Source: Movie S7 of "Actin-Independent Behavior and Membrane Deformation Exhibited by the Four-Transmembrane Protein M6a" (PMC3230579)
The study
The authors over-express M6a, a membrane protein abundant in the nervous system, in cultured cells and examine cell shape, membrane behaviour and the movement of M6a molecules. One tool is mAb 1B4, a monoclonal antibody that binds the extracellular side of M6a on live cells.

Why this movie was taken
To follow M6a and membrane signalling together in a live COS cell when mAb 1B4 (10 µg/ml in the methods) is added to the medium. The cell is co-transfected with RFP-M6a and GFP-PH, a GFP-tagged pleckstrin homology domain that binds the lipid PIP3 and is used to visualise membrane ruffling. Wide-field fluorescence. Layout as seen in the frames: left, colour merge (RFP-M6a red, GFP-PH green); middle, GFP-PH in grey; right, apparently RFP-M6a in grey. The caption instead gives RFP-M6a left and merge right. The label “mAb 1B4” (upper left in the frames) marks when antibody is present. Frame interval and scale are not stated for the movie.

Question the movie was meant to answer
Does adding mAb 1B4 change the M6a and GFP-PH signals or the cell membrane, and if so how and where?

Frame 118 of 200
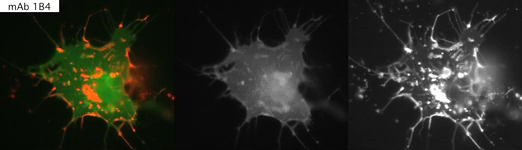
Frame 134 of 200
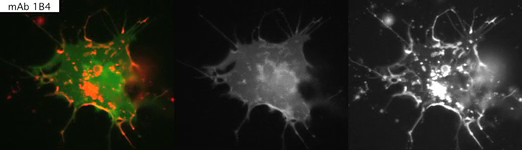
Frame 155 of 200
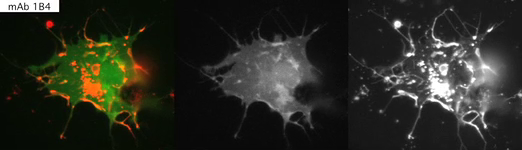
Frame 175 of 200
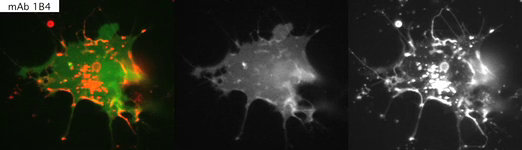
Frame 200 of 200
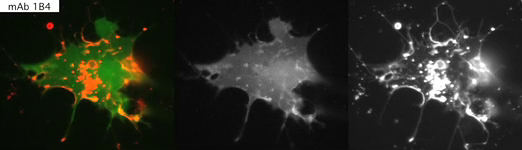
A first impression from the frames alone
A new protrusion fills with GFP-PH but is almost free of M6a, as if clustered M6a were sorted out at its base. Seen: a lobed sheet pushes past the upper margin, clear in GFP-PH but nearly invisible in M6a, while thick M6a ridges stay at its base. It widens, notches near 182-188 and refills, and M6a does not enter over about 50 frames. My notes estimated diffuse M6a in it at about a fifth of the flat cell body, with similar GFP-PH. Known: an unhindered membrane protein normally diffuses into continuous membrane, and before antibody M6a lined every thin protrusion. Inference: cross-linked M6a may be too immobile to enter new membrane, or the ridge may act as a diffusion fence. A bleb detached from the cortex, or a sheet with very little membrane per area, is also possible. It would mean antibody switches M6a from a protein that fills protrusions to one excluded from new ones.

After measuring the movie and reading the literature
New cell sheet grows almost without antibody-clustered M6a
After an antibody gathers the membrane protein M6a into thick ridges, one cell pushes a new sheet past a ridge, and that sheet contains far less M6a than the cell behind it; why M6a stays behind is untested.

What cannot be tested here comes first: no neutral membrane marker, Fab fragment, bleaching or tracking is available, and the movie gives neither time nor scale. The cause of the pattern is inferred. The pattern itself is seen.

In this cell a lobed protrusion leaves the upper margin at about frame 154, reaches about 400 pixels by frame 184, notches and refills. Its GFP-PH matches the flat body (52-63 against 57-59), while its M6a is 2-6 at the 25th percentile, or 3-9.5 at the median, against 20-30 in dim body areas. Panels are aligned and bleed-through is negligible. Compared at equal distance from bright clusters (7-10 pixels), M6a is 8 in the sheet, 23-35 in the body and 1 outside the cell, so glare is not the reason. The ridge at the base stays in place, so the sheet grows past it.

Before antibody a thin lobe of the same cell held nearly as much M6a as the body. Antibody then drains diffuse M6a to about half, and the body level stays at 23-25 from frame 106 onwards. Clustering alone therefore does not explain a sheet three times poorer than the body. The remaining diffuse pool may be immobile, on the glass side or intracellular, and so unable to supply a new ruffle; I favour this at about 45%. A sieve at the ridge is the main rival. Both fit, because M6a diffuses slowly (0.041 um2/s) and the time base is unknown.

Several results limit the claim. Only 1 of 2 new or growing post-antibody protrusions examined shows it: the left lamella is not poorer than the body. The same cell grew almost nothing before antibody. Figure 4 includes a relatively M6a-dim lamella already at -2 minutes, whereas lobes advanced without antibody in S1 and S9 contain M6a. 'Antibody switches M6a to a protein excluded from new protrusions' is therefore too wide.

The paper partly covers it. Its text describes ruffles next to aggregates and aggregates as an obstacle. Figure 4 pictures a GFP-PH sheet beyond an M6a ridge with little M6a, in what looks like a second cell, but text and legend do not mention it. A related restriction, CD44 at leader bleb bases, is published. What remains new is modest: the measured contrast, growth past a stationary ridge, and a body pool that does not enter.

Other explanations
1. Fence or sieve at the ridge (about 30%). For: stationary ridge with a steep M6a drop, continuous GFP-PH, little filling over about 45 frames, and a body residue that does not enter. Against: GFP-PH is largely cytosolic, so its passage says nothing about membrane flow; M6a diffuses slowly (0.041 um2/s) and time and scale are unknown, so slow filling is not proof. Not tested.

2. Sheet with little membrane per area, or a thick cytosol-filled bleb (about 15%). For: no neutral membrane marker. Against: a closed sheet has two membranes per projected area; outline is lobed, notching and spiky; the thin pre-antibody lobe held almost as much M6a as the body.

3. Antibody not required (about 25%, overlaps the others). For: Figure 4 shows a GFP-PH-rich, relatively M6a-dim lamella at -2 min, and the movie's cell grew almost no new area before antibody (one 15-px patch, ratio 1.06), so the same-cell control is missing. Against: M6a is visible in lobes newly advanced without antibody in S1 and S9, though S9 new area was dimmer (about 35 against 97-108 in thicker old area).

4. Display, alignment, bleed-through or glare artefact (below 3%): checks.

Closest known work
Nearest: PMC3230579 (opened; passages and Figures 2 and 4): same antibody, probes and cell type, and a similar M6a-poor sheet pictured but not described or measured. Left as new: the measured M6a/GFP-PH contrast, growth past a stationary ridge, and the steady diffuse pool in the body that does not enter the sheet.

PMC13364714 (opened, passages): CD44 is restricted at leader bleb bases and limits EGFR mobility, with a PI3K gradient. Similar in an anchored surface protein staying at a protrusion base; different in confinement, no antibody, and bleaching tests.

PMC4262254 (not opened; abstract opening): septin-dependent diffusion barrier at spine necks; similar fence idea, different structure.

PMC1950497 (not opened; abstract opening): antibody gathers viral surface antigens into patches and caps; no new protrusions.

Classic antibody capping on motile fibroblasts with a cleared leading lamella is a recollection only; searches 31 and 32 did not retrieve it.

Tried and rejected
Repeated frames, panel shift, bleed-through: rejected.
Glare from clusters as the cause of the body-sheet contrast: rejected by distance matching.
Ridge withdrawal uncovering old cell area: rejected for this movie (ridge at rows 40-41).
My first account, plain depletion of M6a by clustering: weakened, since body M6a levels off at about 24 and is not glare.
General exclusion from post-antibody protrusions: not supported. The growing left lamella has median M6a/GFP-PH of 0.61-0.78, 10th percentile 0.45-0.54, not below the body, although it is full of M6a cables. Newly gained patches elsewhere were tiny: left 12 and 15 px (0.36, 0.64), lower right 45 px (1.96, beside out-of-focus M6a).
S9 new lamella: contains M6a but is confounded by thickness. S6 has no M6a channel.

